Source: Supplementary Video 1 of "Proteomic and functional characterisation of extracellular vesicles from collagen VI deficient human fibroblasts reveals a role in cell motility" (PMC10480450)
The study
The authors isolate extracellular vesicles (EVs) by ultracentrifugation from the culture medium of primary skin fibroblasts, from healthy controls and from patients with collagen VI-related muscular dystrophy. They compare the vesicles' proteins and test what the vesicles do to healthy fibroblasts.

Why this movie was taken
It belongs to the preparatory work for the EV treatment experiments. Living control (healthy) human fibroblasts were grown for 24 h in EV-depleted medium with EVs from control fibroblast medium, labelled with the lipophilic dye Vybrant DiO, then imaged by confocal microscopy. Green: labelled EVs. Red: cell membrane (CellMask, added for 7 min just before imaging). Blue: cell nuclei (dye not named). Single merged panel, no wound and no patient EVs. The printed clock, read as h:min:s, runs from 0 to about 11 min 41 s over 11 frames, so about 70 s apart if evenly spaced. No scale bar; pixel size not given.

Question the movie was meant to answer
Where are the labelled EVs relative to the fibroblasts after 24 h of treatment, and how are they distributed?

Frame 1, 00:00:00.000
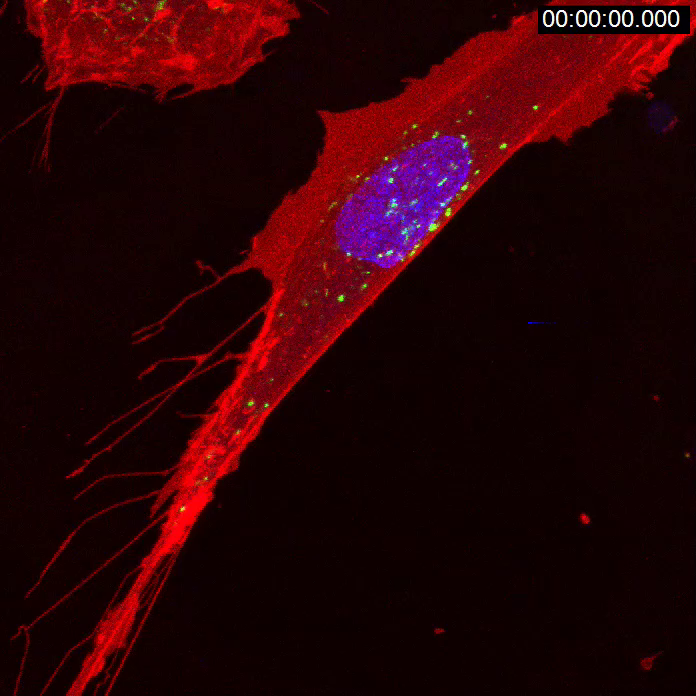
These are healthy human dermal fibroblasts, migratory connective-tissue cells that build and remodel collagen matrix, and that release and take up extracellular vesicles. In other cells, most EVs enter by endocytosis, and dynein carries the resulting endosomes along microtubules toward the nucleus, where late endosomes and lysosomes gather. The experiment asks where DiO-labelled EVs from control fibroblasts lie after 24 h.

By now the main fibroblast has probably internalised much of its DiO cargo. DiO puncta crowd around the nucleus, thin out along the narrow process, and are nearly absent from the broad, thin lamella; vesicles merely stuck to the surface should be scattered more evenly. A single EV is usually around 100 nm, so the larger puncta are more likely endosomes or lysosomes holding many vesicles, or their dye. DiO follows lipid, so it cannot show that EVs remain intact. Puncta overlapping the nucleus may lie above or below it; one view cannot place them inside.

CellMask outlines a spread, polarised cell with an intact oval nucleus. Thin, partly branched fibres beside its narrow process are probably retraction fibres left attached as the edge withdrew, though filopodia are possible. The neighbouring fibroblast also carries DiO puncta, while the cell-free substrate has almost none.

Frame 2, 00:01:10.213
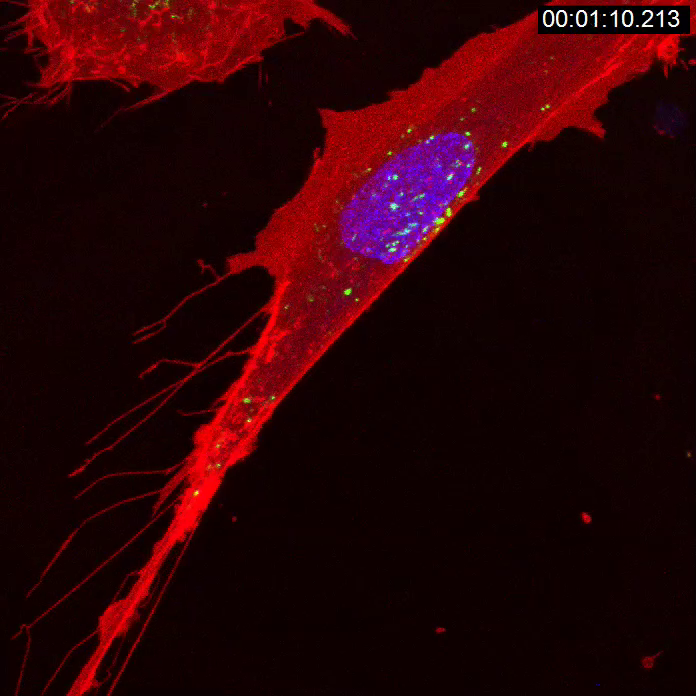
The main fibroblast is probably pulling in its narrow process, as a migrating cell draws up its rear. The process thins along its outer stretch while CellMask-labelled membrane bunches into bulges, and the nucleus edges slightly away from it. In other fibroblasts, myosin II contraction and loosening adhesions drive this. The fibres beside the process hold their outer ends almost fixed as the process shortens, which strengthens the retraction-fibre reading.

DiO puncta in the process shift toward the nucleus together, largely keeping their order, and those farther out move most. That fits cargo carried passively with contracting cytoplasm better than independent motor transport. It does not prove internalisation, since surface-bound vesicles could ride along too. The perinuclear cluster persists with small rearrangements.

The cell also extends its margin at a corner of the lamella and along the opposite side. The neighbour pushes out a pointed protrusion and rearranges its edge fibres, so both cells remain active.

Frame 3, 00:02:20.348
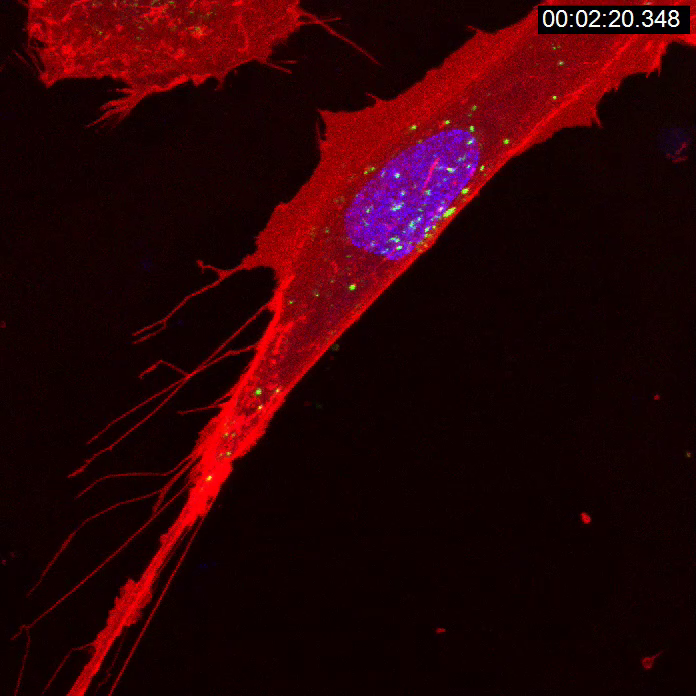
The main fibroblast keeps drawing in its narrow process, and its nucleus now follows a little in the same direction, so the rear is probably pulling forward under sustained actomyosin tension. The membrane bulge farthest out shifts most, the DiO puncta along the process less, and the nucleus and the puncta beside it least. This gradient again fits cargo carried by shortening cytoplasm. The side fibres keep their outer tips fixed while their bases move with the cell, which further supports the retraction-fibre reading.

DiO still clusters around the nucleus, with no visible release or new uptake. A few puncta ahead of the nucleus seem to move farther forward than it does, possibly by motor transport, though 70 s gaps make their identities uncertain. A short CellMask-labelled line now lies over the nucleus, perhaps a tubular endosome or surface fold.

The neighbour withdraws some edge spikes, extends a cluster of finger-like projections, and narrows its pointed protrusion to a long, thin spike. Such remodelling suggests active filopodia alongside edge retraction.

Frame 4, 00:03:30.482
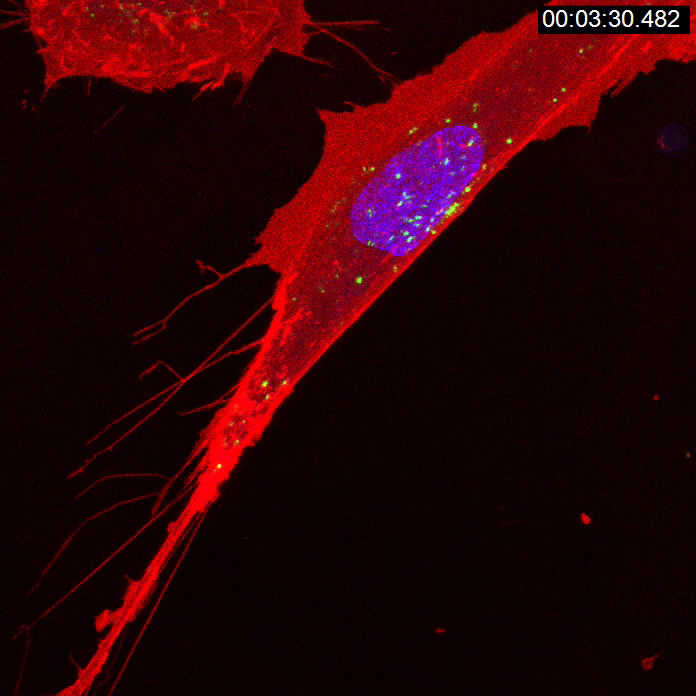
The main fibroblast still draws its rear toward its body. DiO puncta far along the narrow process again advance more than those nearer the nucleus, as expected if contracting cytoplasm carries them. The nucleus creeps forward too, but the puncta beside it on the lamella side stay almost in place, so the nucleus slides past them. The broad lamella, whose concave margin hardly moves, is probably better anchored than the rear. A small rounded CellMask bulge now stands out from the outer process, perhaps a bleb or excess membrane gathering as the process shortens.

The perinuclear DiO cluster persists, with no clear uptake or release. CellMask-labelled lines over the nucleus have changed position and orientation, favouring mobile membrane tubules over a fixed fold.

The neighbour has withdrawn its finger-like cluster, uncovering a faint strand that already lay at this spot at 0:00, probably an older retraction fibre the fingers had grown over. Its long spike now meets the main cell's margin in this view; adhesion cannot be confirmed.

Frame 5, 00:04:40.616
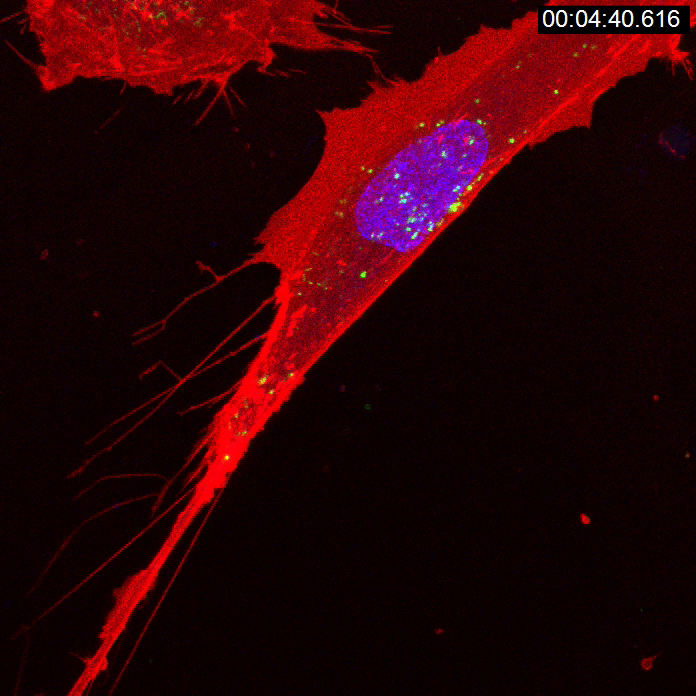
The fibroblast probably moves some DiO-bearing compartments actively while its rear keeps contracting. Where the narrow process joins the body, thin DiO streaks and a short chain of dots appear, where only isolated puncta lay before. They could be tubular endosomes, or one or two fast compartments recorded repeatedly during the scan. Either reading favours internalised dye in mobile endosomes over EVs stuck to the surface, but gives no direction of travel.

Puncta in the outer process still advance together toward the body as it shortens. The rounded bulge no longer stands out and a broader swelling lies nearby, so the bleb or excess membrane was probably absorbed. The nucleus creeps forward again past nearly stationary lamella-side puncta, while the perinuclear DiO cluster persists.

The neighbour pushes out a pointed arm where its long spike stood, and a thin, bent strand from the arm's tip still ends on the main cell's margin at nearly the same place. The spike was probably held there, by the other cell or by the substrate, while the arm grew out along it. Lower on its edge the neighbour extends a new branched cluster of fingers. The main cell's margin beside the strand has sprouted small spikes; whether the touch prompted them is unknown.

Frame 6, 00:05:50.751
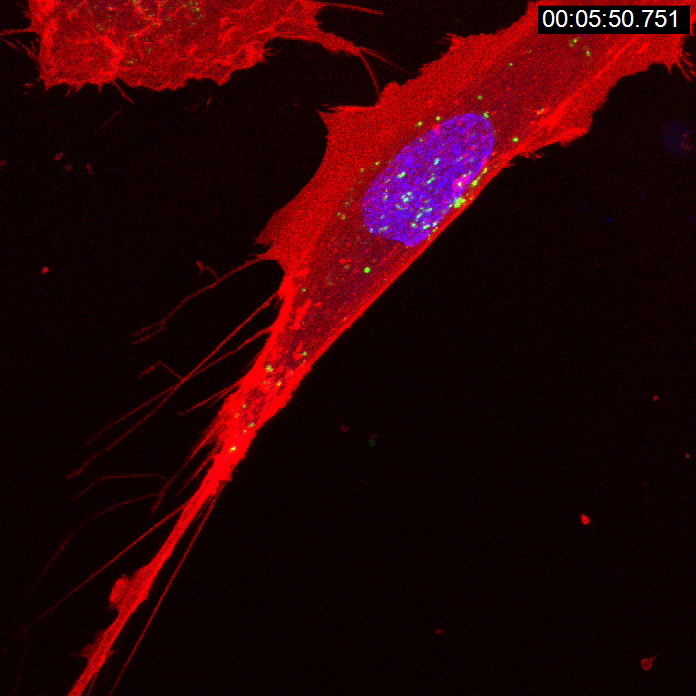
The fibroblast keeps drawing in its rear, and its nucleus speeds up, covering almost half as much distance again as in the previous interval. Process puncta still advance together, but the outermost now travel only slightly farther than the nucleus, so the process is shortening less and the whole rear is moving more. One punctum near the process's edge seems to travel about twice as far as its neighbours, perhaps by added motor transport. The streaks and dot chain near the base of the narrow process are gone, leaving a few isolated dots. Their short life fits fast or briefly tubular endosomes better than fixed structures, though movement out of focus is possible.

A rounded CellMask patch with a DiO punctum inside now overlaps the nucleus's edge. It may be recently internalised surface membrane meeting EV-derived dye in an endosome, or simply overlap in depth. The perinuclear cluster persists.

A rounded bulge stands out again from the outer process, suggesting repeated blebbing or bunching of slack membrane. The neighbour's finger cluster is gone and its arm has thickened, with two spikes running from the tip. One again ends on the main cell's margin, the third frame in a row with such a meeting, which makes chance overlap less likely; adhesion is unproven.

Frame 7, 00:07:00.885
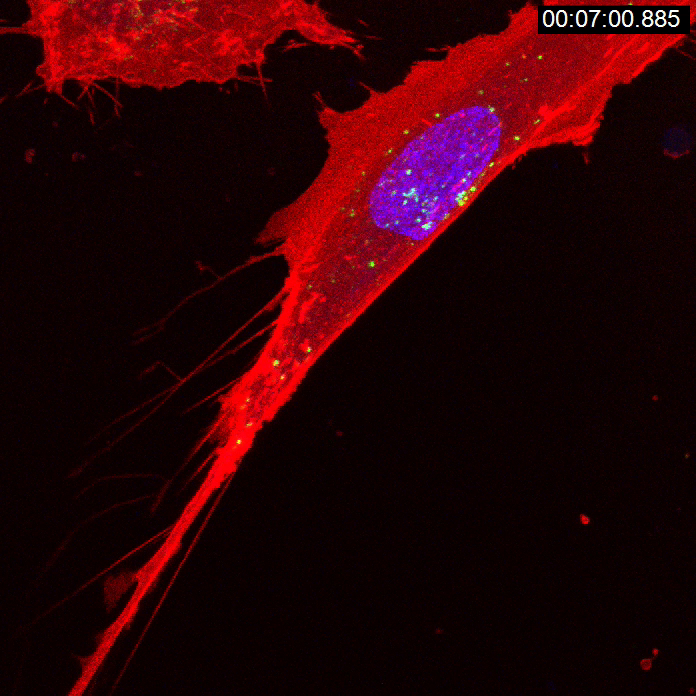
The fibroblast now moves its nucleus forward about as far as the DiO puncta in its retracting process, so the earlier gradient has flattened. The rear and nuclear region are shifting more as one unit, probably because tension from the contracting rear now reaches the nucleus, perhaps with pulling from ahead. The bright DiO cluster beside the nucleus lags, and the nucleus slides past it again.

Some puncta along the nucleus's lamella side change spacing, apparently in opposite directions, and those overlying it regroup toward its rear. Bidirectional motor transport of endosomes could explain this, but identities are uncertain across 70 s. The rounded CellMask patch containing DiO is gone, so that overlap was brief and does not establish a shared endosome.

The outer bulge is now a faint, ragged sheet, which suits a collapsing bleb or a thin membrane flap. The neighbour's arm shortens and its spike no longer reaches the main cell, so the apparent contact lasted a few minutes at most and was then released. The main cell's facing margin curves inward where the spike had ended, with a small spike left on each side; those could be retraction fibres or new filopodia.

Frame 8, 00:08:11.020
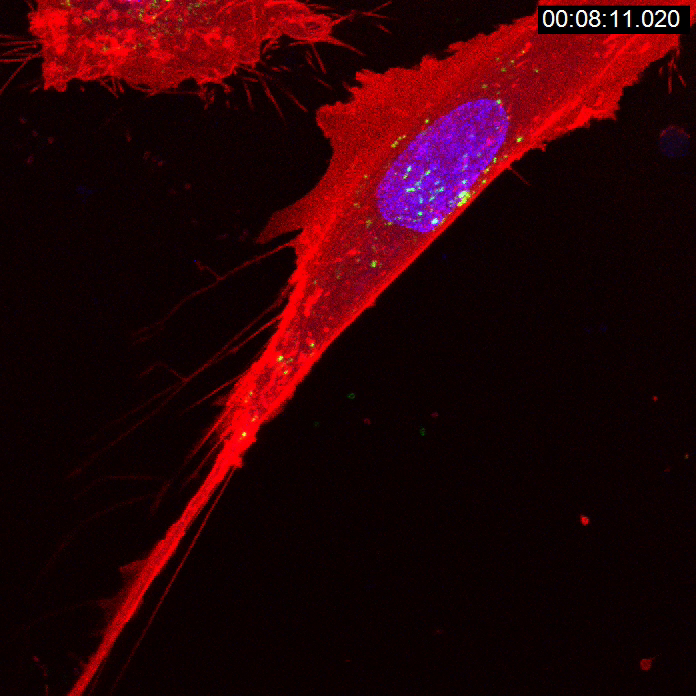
The fibroblast now moves its nucleus well ahead of the DiO punctum just behind it, which hardly advances. The outermost punctum in the shortening process nearly keeps pace with the nucleus, while those nearer the base advance about half as far, so cytoplasm bunches up behind the nucleus. Rear contraction passed along evenly would not open a gap there, so the nucleus is probably also pulled from ahead, as actomyosin does in some cells squeezing through confined spaces (PMC11338266).

The bright DiO cluster beside the nucleus stays put and packs more tightly, which could be endosomes or lysosomes gathering. Puncta over the nucleus spread into short streaks, and a row of dots forms on its lamella side, suggesting elongating or moving endosomes. Two clearer DiO specks join the few seen earlier over the cell-free area; they are probably drifting EV aggregates or dye particles, with no sign that the cell released them.

Lamella fills in between spikes on the margin facing the neighbour, while the opposite edge withdraws its corner. The outer flap shrinks back into the process. The neighbour's arm gives way to many thin spikes, likely filopodia with some retraction fibres. The side fibres have grown very faint while the cell bodies have not, so the focal plane is probably rising off the substrate and their fading does not show that they were withdrawn.

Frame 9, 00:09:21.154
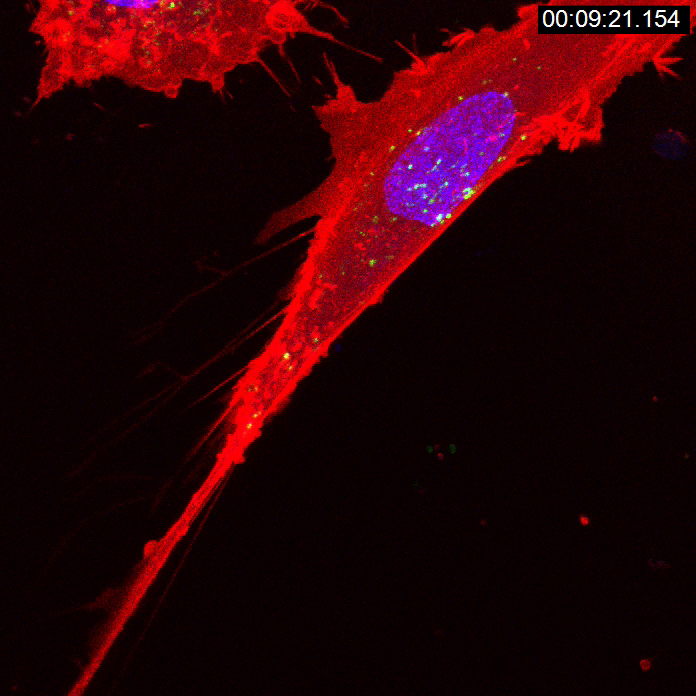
The fibroblast keeps moving its nucleus forward, and the widening gap to a nearly stationary DiO punctum just behind it strengthens the case for pulling from ahead. Puncta in the process still advance toward the body, so rear contraction continues. The bright DiO cluster now follows the nucleus more closely instead of staying put, perhaps through a shifting local link to the nucleus or cytoskeleton. Several puncta gather at the nucleus's trailing edge, while the lamella-side row breaks up, probably as endosomes move independently.

Lamella filled in earlier on the margin facing the neighbour withdraws into a deeper notch, leaving a spiky arm beside it. The opposite margin folds into a CellMask-rich, ruffled patch with finger-like projections, likely ruffling or membrane gathering during retraction. A rounded bulge reappears on the outer process, consistent with repeated blebbing.

The neighbour's nucleus comes farther into view, and its DiO puncta shift the same way, so its cell body is probably moving, although a rising focal plane may add to the effect. Its many spikes give way to fewer, broader points. Off-cell DiO specks change position, supporting drift rather than release.

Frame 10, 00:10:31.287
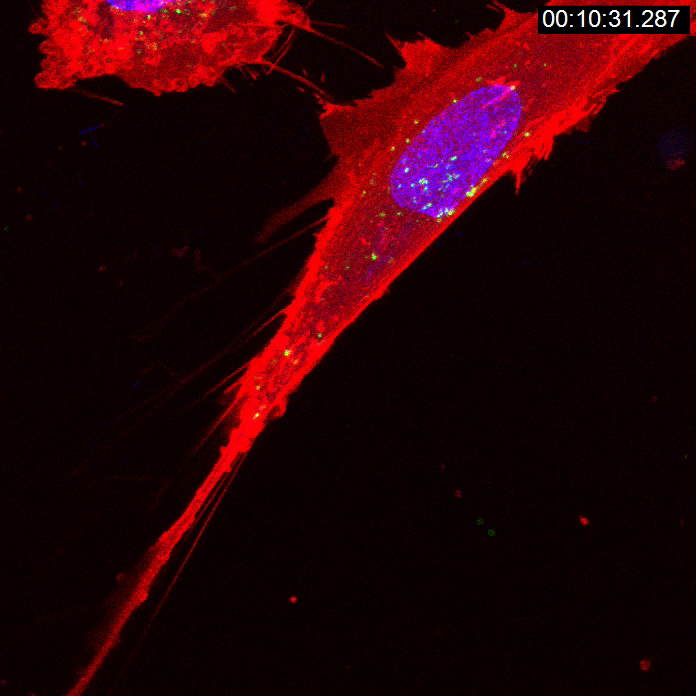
The fibroblast keeps carrying its nucleus forward faster than the cytoplasm just behind it. The DiO punctum there, nearly still before, now advances too but only about half as far, so pulling from ahead probably continues. The outermost process punctum outpaces the nucleus, so rear contraction continues as well and cytoplasm is compressed between them. The bright DiO cluster beside the nucleus lags again, so any link suggested earlier was loose or brief. Puncta at the trailing edge roughly keep up, while the lamella-side row changes spacing without clearly following the nucleus, suggesting different endosomes are tethered or moved differently.

A sharp CellMask line appears over the nucleus's front, with a DiO punctum at its end. It could be a membrane tubule joined to an endosome, but overlap in depth is equally possible.

The ruffled patch draws back into a ragged edge, and the process bulge flattens, as a bleb would. On the margin facing the neighbour, the main cell has withdrawn its spiky arm and pushes out a broad, pointed lobe farther along. The neighbour rounds its points into small bulges, and one thin spike now meets the main cell's corner, the second such meeting; adhesion remains unproven. Paired off-cell DiO specks are displaced together, consistent with drift.

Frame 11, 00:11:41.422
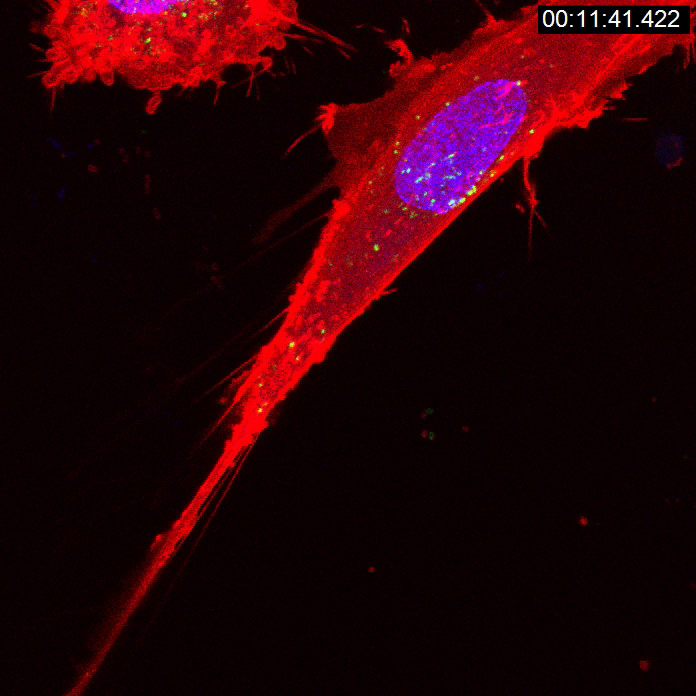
The fibroblast now moves its nucleus and rear cytoplasm forward almost together, as the nucleus slows by about a third. The DiO punctum behind the nucleus keeps pace, so the gap stops widening; rear contraction alone could explain this step, and any pull from ahead is probably intermittent. The bright DiO cluster barely moves, and the nucleus slips past it again.

The punctum at the nucleus's front keeps its CellMask-labelled partner as both advance. A punctum has held this same place at the nucleus's front since 0:00, so it is probably an endosome tethered to the nucleus or trapped against it. More puncta over the nucleus appear as short streaks, consistent with elongating or moving endosomes.

The ruffled margin sends out a long, branched strand beyond its former edge, so this is new protrusion or unfolding membrane rather than a retraction fibre. The pointed lobe facing the neighbour collapses into curled fragments, and the neighbour's spike has left the main cell's corner. The thin lamella near that corner has dimmed but keeps its outline, which fits a rising focal plane better than withdrawal.

Throughout, DiO stays mainly perinuclear, which fits endocytosed cargo, though intact EVs remain unproven.

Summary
Fibroblasts take up EVs mostly by endocytosis, as known from other work (PMC11648447), and endosomes usually gather near the nucleus. The main fibroblast seems to have reached this state before imaging: from 0:00 to 11:41, DiO puncta stay mainly around the nucleus and more thinly along the narrow process.

Meanwhile the cell moves. At first the rear shortens, probably under actomyosin tension: at 0:00–2:20 the outermost DiO puncta travel more than three times as far as the nucleus. By 7:00 the two match, because the rear slows and the nucleus speeds up from about 4:40. The nucleus covers about half its own length by 11:41. It leaves the punctum behind it most clearly from 7:00 to 10:31, then slows. Brief DiO streaks at 4:40 suggest that some compartments also move by motor transport.

The lamella's outline holds until about 8:11, then becomes notched on the margin facing the neighbour. Much of the later change is dimming in place. Side fibres fade from 4:40 while the cell bodies do not, so the focal plane probably rises off the substrate. The neighbour repeatedly extends and withdraws spikes; one meets the main cell's margin at 3:30–5:50 and another at 10:31, neither lastingly. Its edge bulges late.

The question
The movie answers it partly. After 24 h, DiO lies mainly with the cells, as discrete puncta clustered around and overlapping the nucleus, fewer along the process and very few in the outer lamella. All frames show this, most clearly 0:00, 5:50 and 11:41. The neighbour carries puncta too, while the cell-free area holds only a few specks.

Clustering and independent movement (4:40–5:50) favour internalised endosomes or lysosomes. Without depth sections, the movie cannot exclude surface-bound vesicles or place puncta inside the nucleus. Without an organelle marker, DiO cannot show where the cargo sits or that EVs remain intact. Without a dye-only control it cannot even show that EVs carried all the dye: in other cells, proteins and lipoproteins in EV preparations also transfer lipophilic dyes (PMC5699187). Uptake itself was not seen, and two cells are few.

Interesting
First, DiO puncta near the nucleus behave differently. A punctum at its front edge rides with it throughout, one just ahead advances less than half as far and is overtaken, and one behind lags (0:00 versus 11:41). Some endosomes may be tethered to the nucleus and others anchored elsewhere, while the nucleus is pulled or pushed. The relative movement is clear; its cause is uncertain. Test it by tracking nuclei and lysosomes while inhibiting myosin II or disrupting nucleus–cytoskeleton links.

Second, CellMask-rich spots in the process become more distinct by 9:21–11:41, and most appear separate from DiO. Newly internalised membrane may not yet have met the older EV cargo. My confidence is low to moderate, since focus and crowding matter. Test it with timed CellMask pulses, early- and late-endosome markers, and depth stacks.

Third, both cells form ruffles or bulges late, and the lamella becomes notched. This may be normal migration, stress from light or CellMask, or partly a higher focal plane revealing upper-surface folds; my confidence in any is low. Test it by comparing lower light doses, unstained cells and cells without EVs, with focus locked.

